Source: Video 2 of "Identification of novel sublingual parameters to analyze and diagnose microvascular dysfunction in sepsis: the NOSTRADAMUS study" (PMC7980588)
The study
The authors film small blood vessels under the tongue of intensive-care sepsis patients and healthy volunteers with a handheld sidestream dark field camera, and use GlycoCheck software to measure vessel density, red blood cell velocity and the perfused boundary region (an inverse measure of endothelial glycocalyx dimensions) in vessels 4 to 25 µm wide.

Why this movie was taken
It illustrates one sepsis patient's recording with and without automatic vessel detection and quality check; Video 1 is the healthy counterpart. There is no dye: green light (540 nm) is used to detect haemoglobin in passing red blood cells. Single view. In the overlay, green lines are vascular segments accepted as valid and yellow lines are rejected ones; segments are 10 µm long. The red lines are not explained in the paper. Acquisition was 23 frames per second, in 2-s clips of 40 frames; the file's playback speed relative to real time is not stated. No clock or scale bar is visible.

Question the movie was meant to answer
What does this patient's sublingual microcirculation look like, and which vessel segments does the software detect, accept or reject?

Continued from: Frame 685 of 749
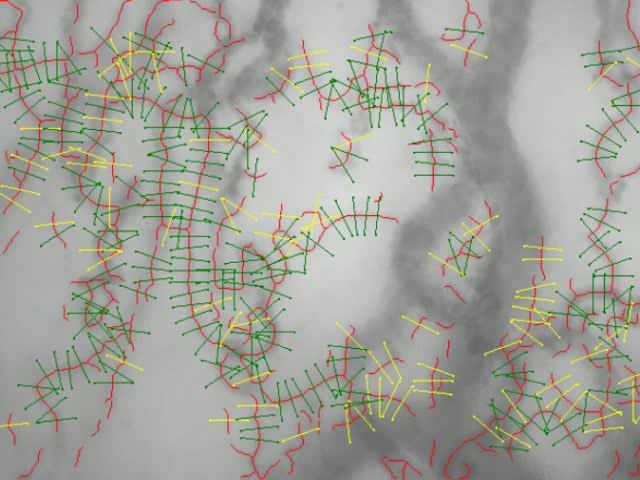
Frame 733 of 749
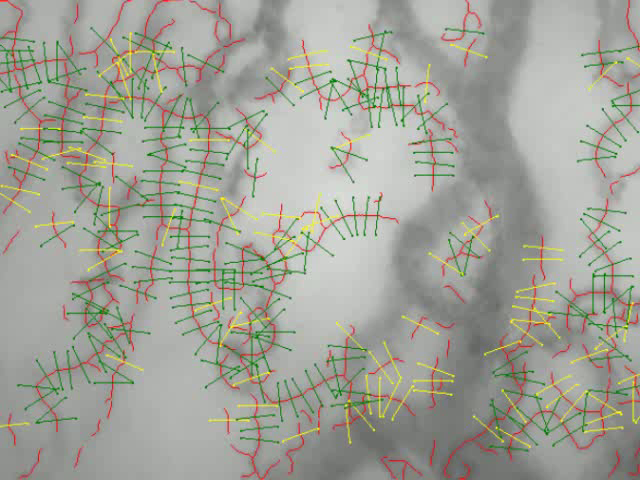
The patient's circulation is not being followed here: the movie holds the clip's opening moment throughout, so red cells, vessels and tissue are frozen by the recording rather than by stasis. The trunk, curved branch and finer network keep exactly the filling they had at frame 375. Midway, vessels and measurement lines turn blocky and pale together and then recover. Because the drawn lines degrade too, this is a compression reset rather than a loss of red cells. The same segments return as accepted or rejected, so the software's verdict on this site has not been revised.

The branch's lower arm again looks broader and more even than at frame 685 although the captured moment is identical. This shows directly that image encoding alone can change the apparent width of a red-cell column in this file, and so undermines any reading of the earlier thinning as a plasma gap or constriction. The hook-shaped capillary still lies beside the isolated trace after the reset. The accepted segments on the paired fine vessels mark measurable columns; a held frame cannot add evidence of flow.

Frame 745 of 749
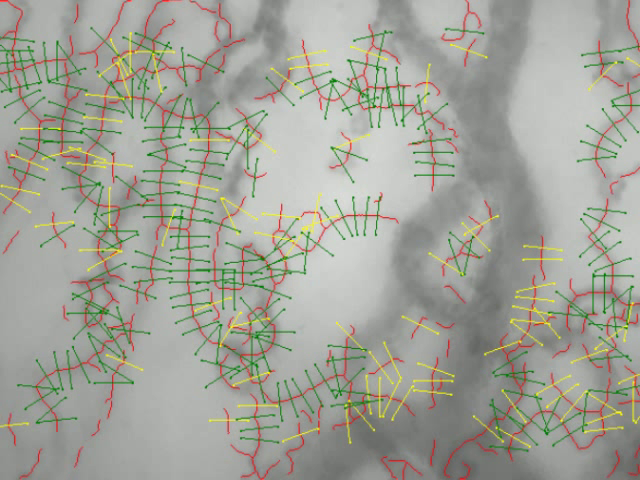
The patient's microcirculation shows no change because the movie still holds the clip's opening moment. Vessel edges, tissue and red-cell columns match frame 375, so this calm does not show that blood has stalled.

The smudge beside the isolated trace is the hook-shaped capillary. The pale island inside the curved branch carries accepted as well as rejected segments, although no distinct red-cell column stands out there under the overlay. The unmarked view shows thin, tortuous capillaries on the island, so the software probably marked real but faint vessels. In contrast, the thin capillary beyond the trunk's outer flank has no segments and is empty at this moment, which suggests that detection depends on when red cells are present.

The movie therefore shows where this patient's red cells lie and which segments were judged measurable. Together with the unmarked showing, it also shows that blood moves through the trunk, the branch and several fine vessels. Glycocalyx loss remains unresolved by eye.

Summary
One short clip of about 40 captured moments is looped, first unmarked (frames 1–373), then with segments (375–749). Its opening moment is held at 375–429 and from about 684 to the end, and it restarts near 483, 540, 596 and 655. Recurrences are replays, not rhythms.

The unmarked view shows that this patient's blood is moving. Taking segments as 10 µm apart and capture as 23 per second, red cells stream down a 40 µm trunk, probably a venule, at about 220 µm/s. Around the curved branch they run the opposite way, at 150–220 µm/s, to the pale island's upstream end. Several fine vessels flow at roughly 95–280 µm/s. One capillary beyond the trunk's outer flank is empty of visible red cells for about 0.75 s and then fills from a neighbouring coil.

Within the clip the trunk drifts several micrometres toward the paired vessels, which move less, so the mucosa deforms slightly. No vessel is shown to constrict or dilate. Apparent thinning of the branch follows video encoding: it changes even within one held moment (685–733).

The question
Largely answered. Accepted segments follow many fine vessels, especially the paired ones. Rejected ones gather at crossings and along the trunk's lower outer flank. Trunk and branch cores, wider than 25 µm, are unmeasured. Roughly a third of the drawn accepted-plus-rejected line length is rejected here, against a fifth to a quarter in the healthy recording; two single clips cannot show that sepsis is the cause. The verdict never changes.

The software marks the hook-shaped capillary in the pale tissue and faint capillaries on the island, but not the capillary that fills late. Why segments are rejected is not shown; the red lines run along vessels and are probably centrelines. Glycocalyx loss cannot be judged by eye. Flow in the narrower paired vessel is unresolved, which does not mean stasis.

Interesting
1. The capillary beyond the outer flank is resupplied in single file at about 125–150 µm/s, with a gap following (unmarked clip; seen under the overlay at 471–480, 531–538, 587–595 and 643–651). Confidence is high that cells enter and moderate that this is intermittent perfusion, since one event was recorded. Septic patients are known to have a lower proportion of perfused vessels (PMC6657098), but healthy capillaries can also be intermittent. Longer recordings would give its on–off times.

2. Flow may surge mid-clip: a deep oblique vessel goes from about 270 to 410 µm/s and back, while the trunk becomes too fast to follow. A pulse is plausible, but skipped frames would look similar. Confidence is low to moderate; time-stamped frames with an arterial pressure trace would decide.

3. The trunk's dark lower island side (431, 498–519, 669) sits where vessels cross it, so overlap is likelier than side-by-side streams. Confidence is moderate; a focus stack would test it.

4. Drift of about 4–5 µm displaces columns from fixed segments (654), whereas the mean perfused boundary region differs by only about 0.3 µm between septic and healthy groups (PMC6657098). Whether the software corrects for drift should be checked by measuring the same clip with and without stabilisation.

